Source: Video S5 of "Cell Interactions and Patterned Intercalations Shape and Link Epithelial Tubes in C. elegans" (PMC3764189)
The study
The authors use live imaging, 3D reconstruction and mutants to examine how the pharynx, the small valve and the intestine form and join into one digestive tract. One part looks for genes that Notch signalling may regulate in pm8, the single donut-shaped muscle cell at the posterior end of the pharynx, next to the valve.

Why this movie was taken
Inx-20 is one of the genes picked in a computational search for possible Notch targets in pm8, and the authors looked at mutants. Live L1 larvae are filmed by differential interference contrast, with no fluorescent marker. Top panel: inx-20(ok681) mutant; bottom panel: wild type. In the first frame, cyan arrows mark pm7 (the neighbouring pharyngeal muscle) and green arrows mark pm8, with labels 'open' or 'closed'; a muscle opens when it contracts. pm8 lies to the right of pm7, so posterior is to the right. Each panel has its own clock in ms, from 0 to 3668 (top) and 3564 (bottom). No scale bar.

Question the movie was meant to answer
How do pm7 and pm8 open and close during pumping, and how does food material move, in each genotype?

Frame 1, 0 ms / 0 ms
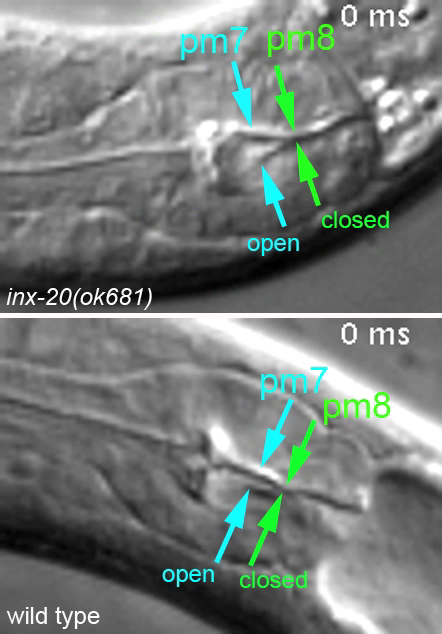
The system is the rear of the feeding pump: the terminal bulb of the pharynx, where food is crushed before it enters the intestine. Pharyngeal muscles have radial myofilaments, so contraction pulls the cuticle-lined lumen open and relaxation lets it close. In the terminal bulb, pm6 and pm7 work the grinder, a set of hardened cuticular plates. Behind them, the single ring-shaped pm8 surrounds the channel leading through the valve to the intestine, so the timing of its opening relative to pm7 should help decide when crushed food passes back.

inx-20 encodes an innexin, the protein family that forms invertebrate gap junctions. Pharyngeal muscles are known to be electrically coupled, so losing INX-20 could plausibly uncouple or delay pm8 relative to pm7, though its structure or contractility could also be affected.

Both larvae start in the same labelled state, with pm7 contracted and pm8 relaxed. Just behind the refractile grinder the lumen walls diverge at pm7, most clearly as a wedge in the mutant, then meet at pm8 and continue as one thin line toward the intestine. The mutant therefore still contracts pm7 and can close pm8. A single instant cannot show whether pm8 opens on time, or at all; that needs the following frames.

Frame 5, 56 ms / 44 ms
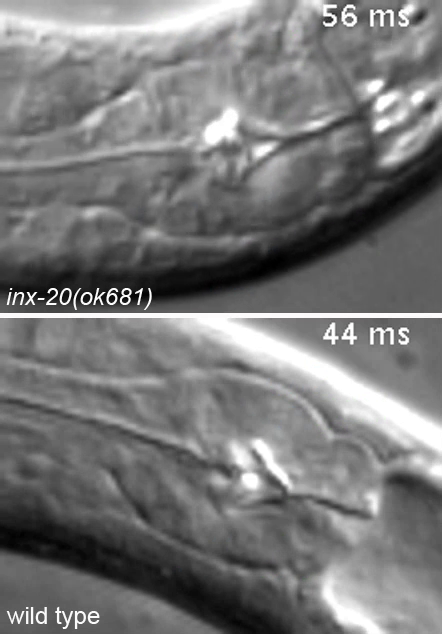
In both larvae the terminal-bulb muscles drive a grinder stroke while pm8 stays relaxed. In wild type, by 44 ms the refractile plates have shifted back toward pm8 and swung apart, turning the long pm7 chamber into a shorter, more steeply flared funnel. The mutant shows the steps in order: at 28 ms its pm7 wedge has widened while the plates have barely moved, and by 56 ms the plates too have swung back above a sharply flared chamber. pm7 therefore opens first, and its further shortening probably turns the plates, which fits other work in which contraction of the posterior pharyngeal muscles rotates the grinder (PMC7239488).

Behind the funnel, the lumen remains a single thin line through pm8 in both genotypes, pinched shut where pm7 meets pm8. A closed pm8 should hold material in the pm7 chamber during grinding, but no particle can be followed through it here.

The mutant therefore retains the pm7 and grinder movement, so any defect may lie in pm8's later opening. The sparse, unequal sampling does not allow a comparison of stroke speeds.

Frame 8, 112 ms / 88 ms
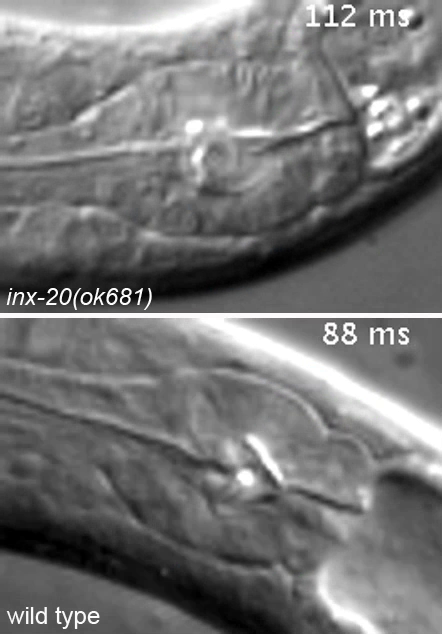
The mutant ends the backward phase of its grinder stroke, while wild type holds it. The mutant's plates stay back and its pm7 walls stay flared from 56 to 84 ms. By 112 ms, the refractile plates have swung forward and spread into a rounded outline, and the steep funnel behind them has narrowed to a shallow wedge. This change, completed within one 28 ms step after a hold at least as long, probably reflects relaxation of pm7 and recoil of the stiff cuticle. A renewed pull from pm6 could also move the plates, and the remaining wedge suggests that pm7 is not fully closed.

In wild type, the plates and pm7 funnel keep their arrangement from 44 to 88 ms, with only a slight shift of the whole bulb. That is no sign of slower relaxation, because the wild-type clock has only just passed the point where the mutant was also still holding.

pm8 remains closed in both, its lumen a thin line. In the mutant, it has not opened as pm7 narrows.

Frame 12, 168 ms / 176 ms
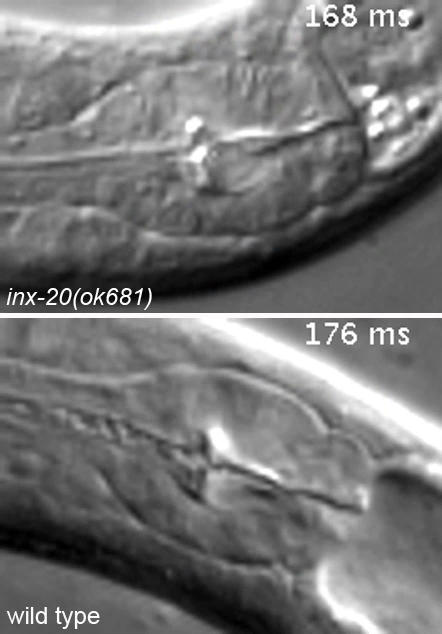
Wild type now appears to open pm8 as its grinder returns. At 132 ms the plates are swinging forward, the pinch at the pm7/pm8 border has gone, and the front of pm8's lumen has lifted into a straight, broader channel with a bright gap beneath its upper wall. By 176 ms the plates are fully forward, pm7 has narrowed to a long, shallow chamber, and pm8 is pinched shut again. pm8 probably contracts just as pm7 relaxes, which would take over the crushed contents and pass them toward the valve; no particle is seen making that trip.

The mutant's plates settle into a compact forward position from 112 to 168 ms, yet its pm8 stays a closed, sloping line throughout the return. One cycle cannot show whether this opening is lost, late or merely missed.

The wild-type isthmus lumen, a smooth line at 88 ms, becomes beaded by 132 ms and granular up to the grinder by 176 ms. This is probably food entering as isthmus muscle opens the lumen, although the opened cuticle lining itself could contribute. The mutant's isthmus stays smooth, perhaps simply because no food is arriving.

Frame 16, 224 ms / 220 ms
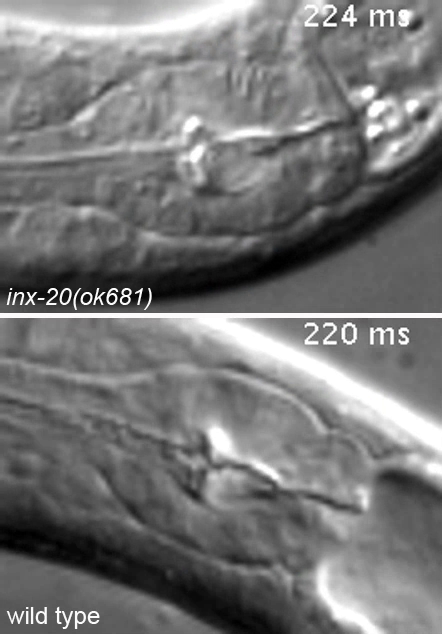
Wild type is already starting its next stroke. Between 176 and 220 ms the upper wall of pm7 arches and its lower wall runs back to meet the pinch at pm8, so the chamber reopens while the plates are still forward. pm7 contraction thus leads the grinder, and pm8 is shut as the chamber enlarges, which should stop it sucking gut contents forward.

The isthmus appears to be passing its contents back to the grinder. The granular texture that filled its lumen at 176 ms has thinned by 220 ms in the anterior part, while the stretch just ahead of the plates stays rough. This fits peristalsis, known from other work to follow some pumps as a wave of contraction and relaxation from the middle to the rear of the isthmus (PMC6499512). It supports reading the beads as food, though no single particle can be followed, and a simple closing of the cuticle lining would look similar.

The mutant's isthmus, grinder and pm7 barely change, so its terminal bulb is probably resting between strokes. Its pm8 remains a sloping closed line, still without the opening that wild type made as its plates returned.

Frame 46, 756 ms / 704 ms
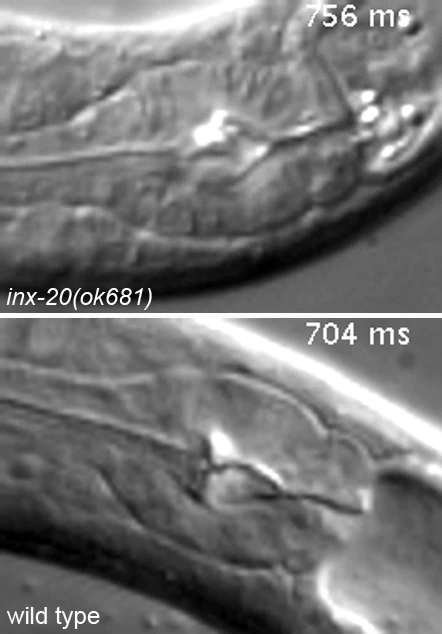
The two larvae now differ in when pm8 opens. Wild type completes two strokes, with plates moving back at 264–308 and 528–572 ms. pm8 is shut as pm7 opens; then its upper wall lifts and the pinch at the pm7/pm8 border disappears at 352–396 and again at 572–616 ms, and it is shut once more by 440 and 660 ms. pm8 thus opens once per stroke, for roughly 40–90 ms, as the plates return and pm7 narrows.

The mutant's pm8 opens late and stays open. From about 308 ms, roughly 200 ms after its plates came forward, the pm8 lumen line straightens and separates from pm7's lower wall. A small body shifts forward toward pm7 by 392 ms, and a granule sits at the valve end from 420 ms. The channel remains open to about 588–616 ms while pm7 and the grinder rest, an opportunity for gut contents to enter. pm7 reopens at 644 ms with pm8 pinched shut and bright bodies in its chamber, and the plates swing back at 728–756 ms. Those bodies may be material admitted while pm8 was open, though their passage is not seen.

The wild-type isthmus beads again as the plates return; the mutant's stays smooth.

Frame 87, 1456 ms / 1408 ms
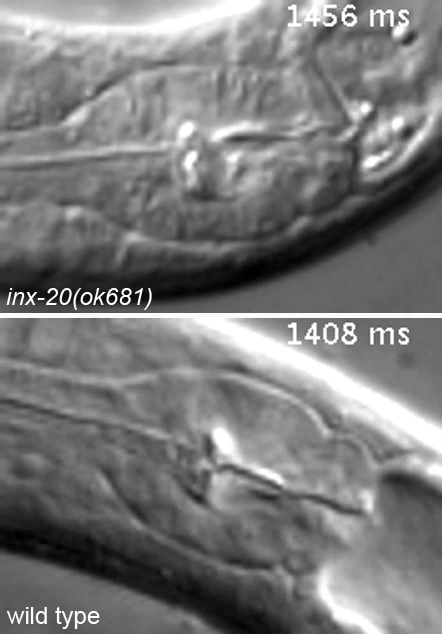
In the mutant, material appears to move the wrong way, from the valve end forward through pm8 into pm7. After the plates return at 784 ms, pm8 stays shut for the rest of that rest period. The isthmus opens locally from 812 to 1008 ms, so it can still contract. pm7 reopens at 1064 ms with beads in its chamber, the plates swing back at 1148–1204 ms and return by 1232 ms, again without pm8 opening. Only at 1316 ms does a refractile body appear at the rear of pm8; it advances to the pm7 border by 1400 ms as pm8's wall lifts. By 1456 ms granular material lies in pm7 and pm8 is wide.

The isthmus is smooth meanwhile, so this material probably came from the intestine. pm8 is opening while pm7 rests, outside its proper phase, which could follow lost INX-20 coupling. Entry into the focal plane sideways is possible, though its neighbours stayed sharp.

Wild type makes three strokes, with plates back at 792, 1056 and 1232–1320 ms. pm8 opens in each as pm7 closes, at 836, 1100 and, most widely, 1276–1364 ms, when a large granular bolus lies in the rear isthmus. Between openings it is pinched shut, with no visible backflow.

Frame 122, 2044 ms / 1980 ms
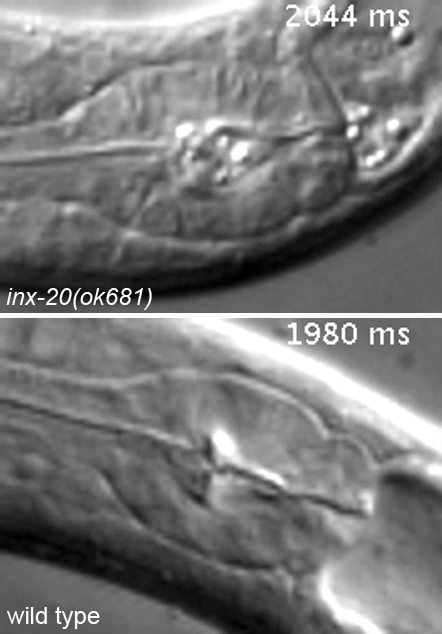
The mutant now contracts pm7 and pm8 together, joining pharynx and gut into one open channel. pm8 is already open when pm7 opens at 1456–1484 ms, and from 1512 to 1596 ms, with the plates back, both lumens gape and hold large refractile bodies. This supports backflow. The plates return at 1624 ms and pm7 narrows, but pm8 does not close: from 1652 to 1960 ms it stays open, packed with nearly motionless granules that reach the valve.

At 1988 ms pm7 opens again and the granules blur into forward streaks. By 2016–2044 ms they lie in pm7 and around the grinder, and pm8 has closed to a thin line. pm7 contraction probably enlarges its chamber and draws in whatever the open pm8 holds, with intestinal pressure possibly helping. pm8 can open and close without INX-20, so the fault looks like lost timing, consistent with weakened coupling to pm7, though coupling is not measured here.

Wild type makes two strokes, with plates back at 1584 and 1848 ms. pm8 is shut each time pm7 opens and opens only as the plates return, at 1628 and 1892 ms. That alternation would block such suction, though no comparable granules test it.

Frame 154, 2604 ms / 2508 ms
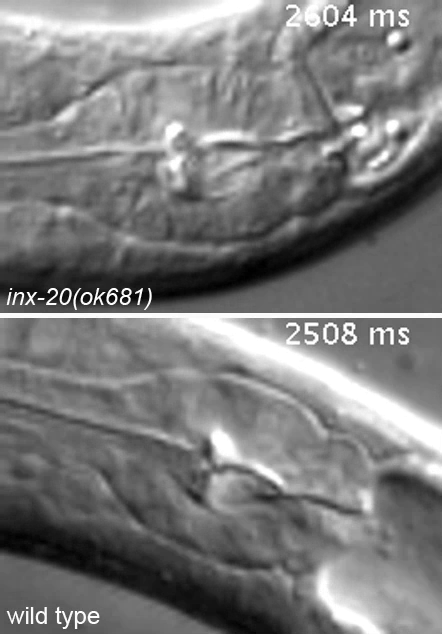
The mutant clears its pm7 chamber, but its open pm8 lets contents shift back and forth. The plates stay back to 2128 ms and return at 2156 ms, when pm7 has closed and most of its granules are gone. Some apparently went forward: a bright body appears in the isthmus just ahead of the grinder at 2072 ms, while the isthmus farther forward is smooth. It stays there until about 2352 ms and is carried back to the plates by 2380–2464 ms, probably by peristalsis.

From about 2184 to 2576 ms, with the bulb at rest, pm8 is open again. A refractile body moves from its border into pm7 by 2240 ms and has left by 2408 ms, after which bright material shifts through the front of pm8 toward the valve until 2548 ms. Contents thus pass both ways. At 2604 ms pm7 starts to open, this time with pm8's front closed, unlike the two preceding strokes, so pm8's phase relative to pm7 is variable.

Wild type makes two strokes, with plates back at 2112 and 2332–2376 ms, about 240 ms apart. pm8 opens at 2156 and 2376–2420 ms as pm7 narrows, and is shut while pm7 opens, with no visible backflow.

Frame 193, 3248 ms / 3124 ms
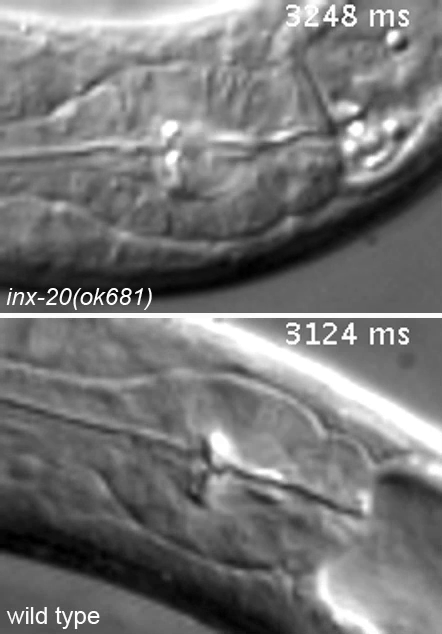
The mutant makes two strokes, and the second can be followed drawing gut material forward. In the first, pm7 opens at 2632 ms with a bright body in its chamber, the plates go back by 2716 ms, and pm7 is closed and empty at 2744 ms. From 2772 to 3052 ms a refractile granule sits in the rear of pm8, so that end is not sealed although the front stays closed. At 3108 ms pm7 begins to open and a bright streak crosses the rear of pm8. By 3136–3164 ms granules lie in the widening pm7 chamber. This order supports suction by pm7 through a pm8 that is not fully sealed when pm7 contracts.

The plates are back by 3220 ms. By 3248 ms they are forward and pm7 is clear. Brighter granules just behind the valve suggest some were expelled, but the path is unseen, and crushing or movement out of focus could also clear them. pm8's front shows no lasting opening at either return.

Wild type makes three strokes, with plates back at 2596–2640, 2816–2860 and 3036–3080 ms. pm8 opens at 2640–2684, 2860–2904 and 3080–3124 ms, always late in the stroke. Its regularity makes mistiming the more likely mutant fault, although weak closure remains possible.

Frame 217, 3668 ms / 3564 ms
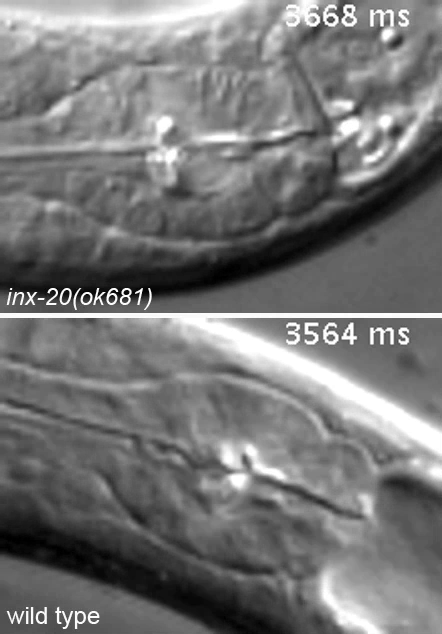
The mutant repeats the reflux cycle, which strengthens the case that pm7 suction acts on a pm8 that is not sealed. A small granule sits at the valve end of pm8 at 3416 ms, while pm7 is nearly closed. pm7 opens at 3472 ms and widens by 3500 ms, when a bright streak crosses the valve end of pm8. Granules lie in the pm7 chamber at 3528–3556 ms, and a bead appears just ahead of the grinder while the isthmus in front of it is smooth, so some material may be pushed on into the isthmus. The plates are back at 3584 ms. By 3640 ms pm7 has closed and cleared, with enlarged bright material behind the valve. Some was probably expelled, though its passage is not seen.

Wild type makes two strokes, with plates back at 3300–3344 and 3520 ms. pm8 opens at 3344–3388 ms and again at 3564 ms, when the plates are returning and the isthmus beads again.

INX-20 is thus dispensable for pumping itself and for pm8's ability to open. What its loss accompanies is a pm8 that no longer opens briefly at each plate return, and repeated backflow. Mistimed contraction explains both best; weak closure may add to it.

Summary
The terminal bulb grinds food and passes it through pm8 and the valve to the intestine. Contraction of its radial muscle opens the lumen. In each stroke pm7's chamber widens, the grinder plates swing back and then return.

Wild type made 15 strokes in 3564 ms, about one every 250 ms. pm8 was pinched shut each time pm7 opened, then opened for roughly 40–130 ms as the plates returned and pm7 narrowed: at 132, 352–396, 572–616, 836, 1100, 1276–1364 (the widest), 1628, 1892, 2156, 2376–2420, 2640–2684, 2860–2904, 3080–3124, 3344–3388 and 3564 ms.

The inx-20 mutant made 8 strokes in 3668 ms, and its pm8 was not tied to them. pm8 stayed shut at the plate returns of 112, 784 and 1232 ms. It opened late and long while the bulb rested (about 308–616 ms), from 1316 to about 2016 ms right through a stroke, and again at about 2184–2576 ms. Granules moved forward through it into pm7 at 1316–1484, 1988–2044, 3108–3164 and 3472–3556 ms. Pumping therefore persists without INX-20, while the barrier between pharynx and gut fails intermittently.

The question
In wild type, pm7 and pm8 alternate: pm7 opens with pm8 closed, then pm8 opens as pm7 closes. This should make a two-step, one-way pump. Beads in the isthmus suggest food moving toward the grinder (for example 132–220 and 1276–1408 ms), with no visible reflux. No particle is seen crossing the wild-type pm8, and its opening is read from the lumen wall lifting and a gap appearing beneath it.

In the mutant, pm8 opens while pm7 rests (308–616, 1652–1960 ms) or together with pm7 (1484–1596 ms). Material then moves from gut to pharynx, probably by pm7 suction, and partly back again (2408–2548 ms). Some is probably expelled as pm7 closes, but that path is unseen. Mistimed pm8 contraction explains both the missing and the prolonged openings; weak closure may contribute at 3108 and 3500 ms. Loss of electrical coupling is a plausible cause, since INX-20 is found at the pharyngeal–intestinal junction (PMC13252183), but coupling is not measured, and only one larva per genotype is shown.

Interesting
1. The mutant's gut contents behind the valve rearrange in abrupt steps that accompany strokes (near 700, 1500, 2050–2150, 2700, 3200 and 3580 ms). Pumping may exchange fluid across the valve, although tissue displacement and drift of the larva contribute. Confidence is moderate. Fluorescent beads tracked relative to the valve would separate flow from movement.

2. Refluxed material may pass forward beyond the grinder. In the mutant, refractile bodies appear in the isthmus just ahead of the plates at 1512–1624, 2072 and 3528–3612 ms, during strokes in which pm7 holds granules and while the isthmus farther forward is smooth. Confidence is moderate, because food arriving from the mouth was not excluded. The mutant's isthmus also opened at 812–1008 ms, so its peristalsis is not lost. Labelling gut contents alone would test the source.

3. The mutant pumped at about half the wild-type rate, 8 strokes against 15. Backflow or poor feeding could slow pumping, or the two larvae may simply differ in state. Confidence in the counts is high, but low for a genotype effect. Pump rates in many larvae, with simultaneous pm7/pm8 calcium imaging and pm8-specific INX-20 rescue, would separate faulty coupling from these alternatives.

